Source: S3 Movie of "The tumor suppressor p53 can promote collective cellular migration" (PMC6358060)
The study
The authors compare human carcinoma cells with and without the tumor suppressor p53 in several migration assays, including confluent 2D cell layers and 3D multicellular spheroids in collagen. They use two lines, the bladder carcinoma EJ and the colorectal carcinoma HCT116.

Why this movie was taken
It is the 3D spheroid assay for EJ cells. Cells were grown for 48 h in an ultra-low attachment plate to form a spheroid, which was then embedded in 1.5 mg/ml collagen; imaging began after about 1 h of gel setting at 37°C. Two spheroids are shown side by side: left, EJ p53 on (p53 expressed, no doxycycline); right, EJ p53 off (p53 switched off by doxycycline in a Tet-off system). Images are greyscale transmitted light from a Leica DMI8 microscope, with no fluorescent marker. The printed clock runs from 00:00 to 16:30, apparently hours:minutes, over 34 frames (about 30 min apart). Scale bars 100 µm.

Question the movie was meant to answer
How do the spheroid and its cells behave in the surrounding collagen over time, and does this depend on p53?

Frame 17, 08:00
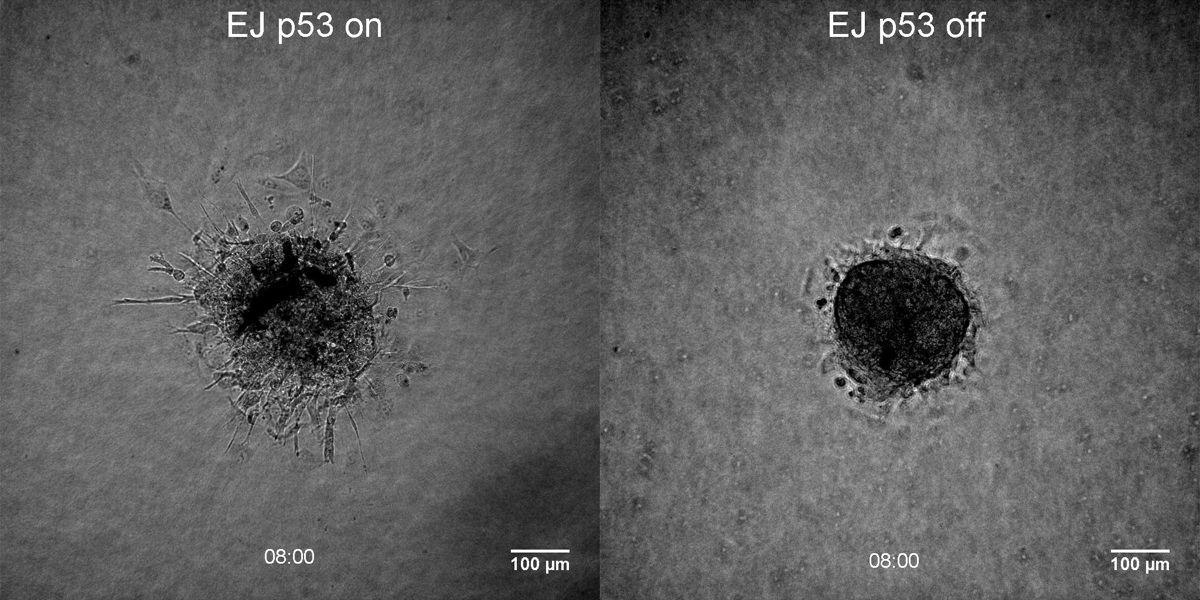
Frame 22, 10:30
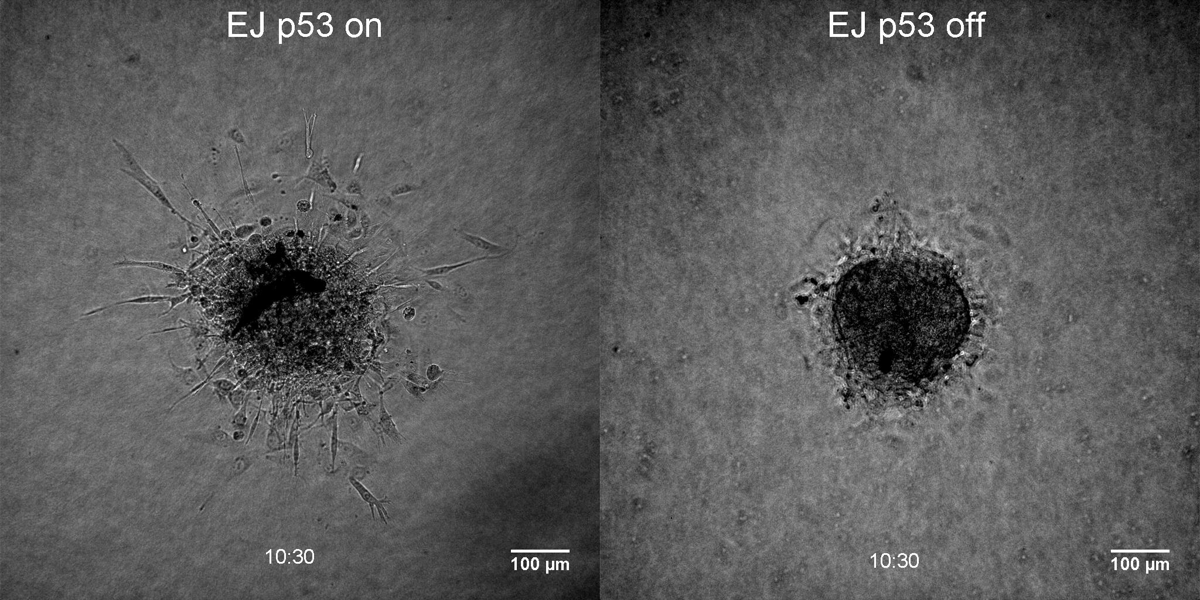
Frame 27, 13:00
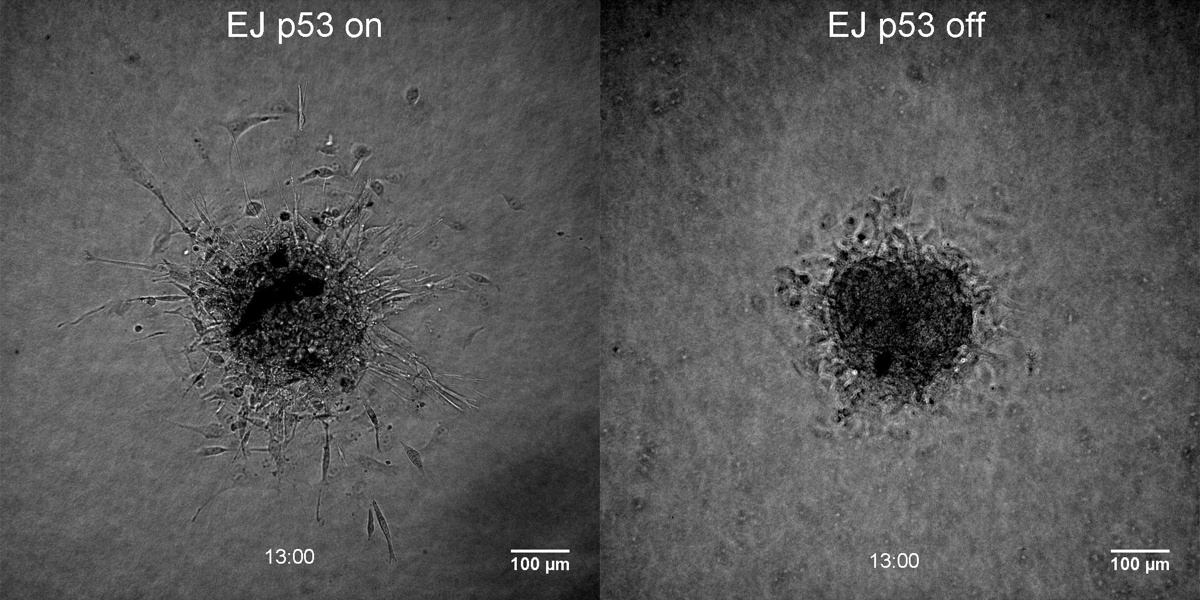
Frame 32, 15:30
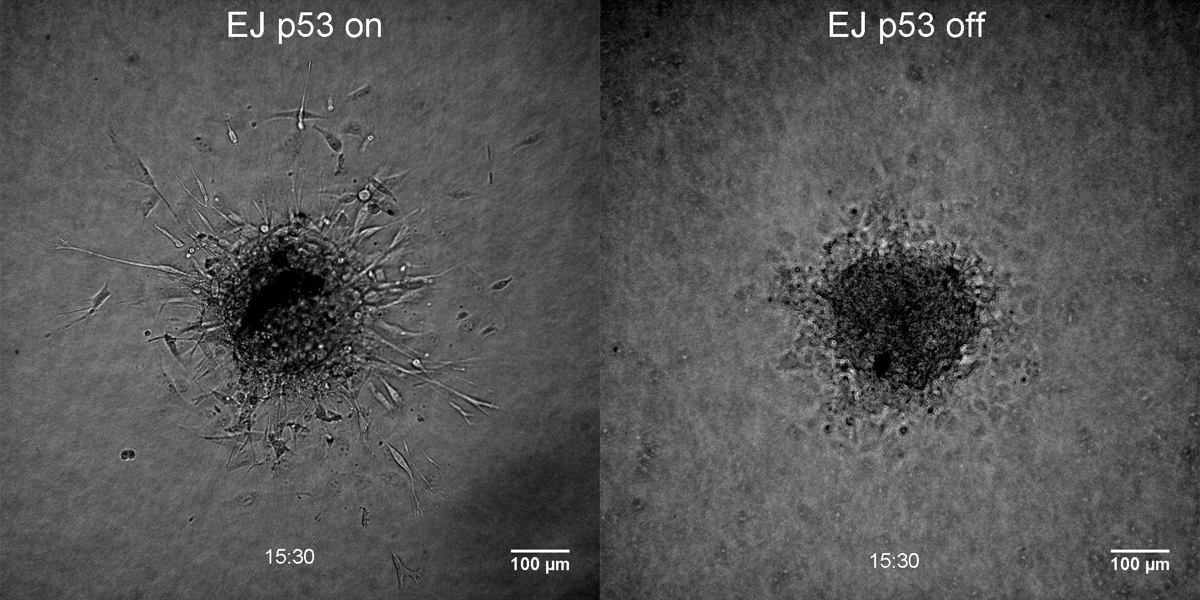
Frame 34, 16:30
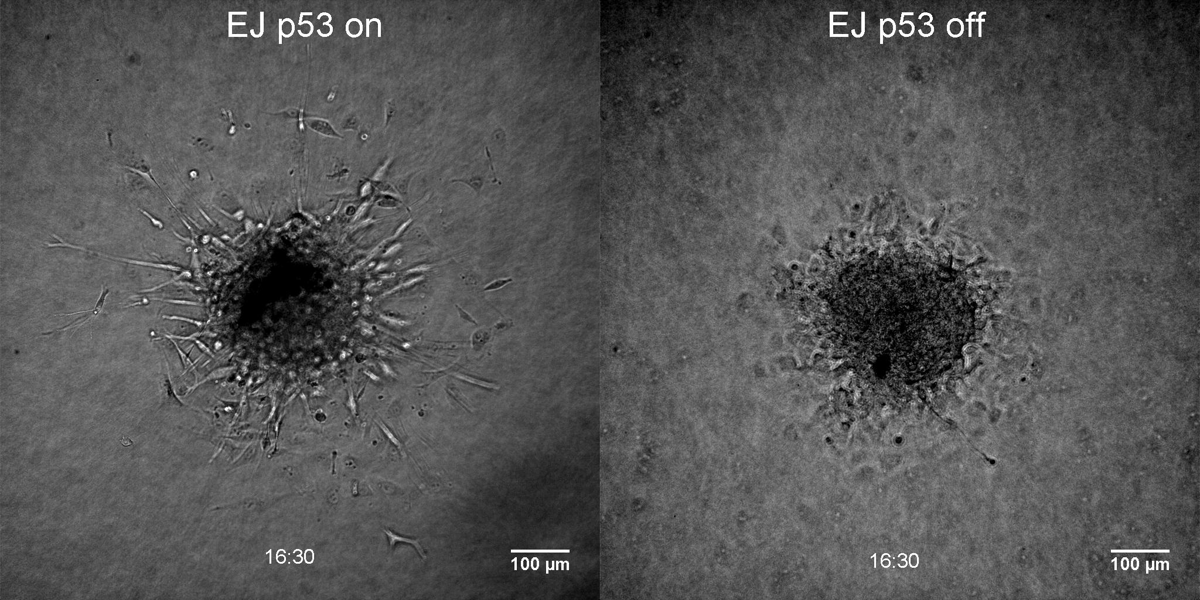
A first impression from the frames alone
A thin strand with a dark terminal bulb shoots out of the p53-off mass far faster than its neighbours move. Seen: at 16:00 a thin dark strand with a bulb projects from the lower-right core. By 16:30 the bulb lies roughly 95-100 µm farther out along nearly the same line, and the strand stays connected to the core. A small thickening lies about where the bulb was before. The strand emerges close to a dark nub seen on the rim from about frame 24, which the notes did not link to it. Inference: about 3 µm/min is fast for mesenchymal carcinoma migration in collagen. It would fit a rounded, amoeboid-like cell pulling a membrane tether, a long tubular process growing at its tip, or a cell sliding along a taut fibre. A fungal hypha or lint must also be considered. If cellular, this is a fast escape mode in the condition that otherwise disperses slowly.

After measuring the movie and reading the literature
A dark bead darts out on a thread
In the last hour of the film one dark bead, about as big as a nearby small rounded body, appears to move about 140 micrometres out from the edge of one p53-lacking tumour ball while staying joined to it by a thin thread; whether it is a cell was not tested.

What the bead is cannot be tested in this film: there is no nuclear or membrane label, no short-interval imaging and nothing after 16:30. Repetition cannot be tested either, because there is one EJ p53-off spheroid, with one event seen over two intervals.

Most cells around that spheroid creep outward over hours. One object behaves differently. A compact black body sits nearly still on the lower-right rim in frames 23-31 and shifts slightly by frame 32. At 16:00 a bulb lies 40 um farther out on a short thread; at 16:30 it is a further 100 um out, still joined to the spheroid by a thread about 157 um long. The last step averages 3.3 um/min. Drift is under one pixel and nearby tissue shows no hidden time gap. The inner thread keeps its course while a new outer part appears, against a stiff fibre sliding out.

I favour a small rounded cell or fragment trailing a membrane tail (about 50%). Several measurements go against it. The rim body was smaller (4.2-5.8 px) than the bulb (6.8-7.3 px), and dark material remained at or near earlier positions. Template matching failed to link the bulb across either interval. Those points fit a growing process or a fungal hypha too. Processes on other spheroids extend at only about 25 um/h; a hypha is disfavoured by the cell-like bulb and lack of other filaments, not excluded.

A special escape route for p53-off cells is not supported. One cell beside the p53-on spheroid may move about 80 um in 30 min (frames 28-29), although its thread lies ahead and identity was judged by eye. Frequencies could not be compared. No such ejection was seen in sampled frames of two other movies, one a poor comparison.

The text read does not mention the event, but Fig 6A shows it: bulb and outer thread lie outside the yellow invasion outline. Landmark positions suggest that panel is frame 34 or close to it (inference).

The nearest paper opened describes slingshot migration, a stall followed by a sudden jump, including in soft collagen. Matrix recoil and tail release, measured there, are not shown here. T24 bladder cells in collagen average 7.5-14.9 um/h, so this is a high single-interval speed. What is left is one untraced example, probably of a known kind, needing minute-scale imaging with labels.

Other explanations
1) A cellular process growing at its tip with a swollen end, cell body still in the spheroid (about 25%). For: inner thread fixed, node and thickening left behind, bulb larger than the rim body. Against: spheroid protrusions of 30-100 um extend at about 25 um/h against about 200 um/h here. 2) Fungal hypha or other contaminant (about 15%). For: tip extension on a fixed trunk, increasing step, thin thread, material left behind. Against: large dark terminal bulb, a dark body at the site for hours, no other filament or branch seen in the field. The text read mentions no contamination check; the hyphal paper opened gave no usable rate, so rate does not decide. 3) Lint, rigid fibre or debris moved by flow (about 7%). Against: drift 0.6 px or less, inner thread not translated. 4) Splice, focus or time-gap artefact (about 3%). Against: correlation unchanged and same object in Fig 6A (not independent if that panel is this frame).

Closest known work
Nearest: PMC6414652 (opened), slingshot migration: stationary stretch then sudden translocation, in synthetic fibres with several cell types and 3T3 cells in 1.0 mg/ml collagen. Same: still, then a jump. Different: tail rupture and matrix recoil were measured there; here the tail stays and the matrix is unseen, so recoil is not shown. Left as new: only one example at an EJ p53-off spheroid with the thread retained. PMC9098560 (opened): T24 bladder cells in 0.95-4.5 mg/ml collagen average 7.5-14.9 um/h, mesenchymal and amoeboid; here a single peak of about 200 um/h, not a mean. PMC10605924 (opened): 30-100 um spheroid protrusions, about 25 um/h; no leading bulb in passages read. PMC3534040 (opened): microtubule-based protrusions in collagen after EMT; no such ejection in passages read. PMC5261818 (opened): hyphal tip growth, no rate obtained. PMC4328143 and PMC6863396: abstracts only, fast contractile amoeboid migration and rear retraction.

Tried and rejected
Automated forward-backward template tracking was rejected: many implausible long matches and it failed its positive control, not recovering the bulb at 33->34 (this also means identity was not confirmed by matching, and 32->33 failed too). Block-displacement maxima had the same problem: they list steps of 70-95 um in both panels that cannot be trusted either way, so 'far faster than all neighbours' is not established statistically. No population speed distribution or p53 comparison is claimed. Searches on p53/amoeboid and EJ cells found no matching report; limited search. The nub linked by the first reader is real, but the bulb is better followed to a separate compact body at (930,402), with the size mismatch stated above.

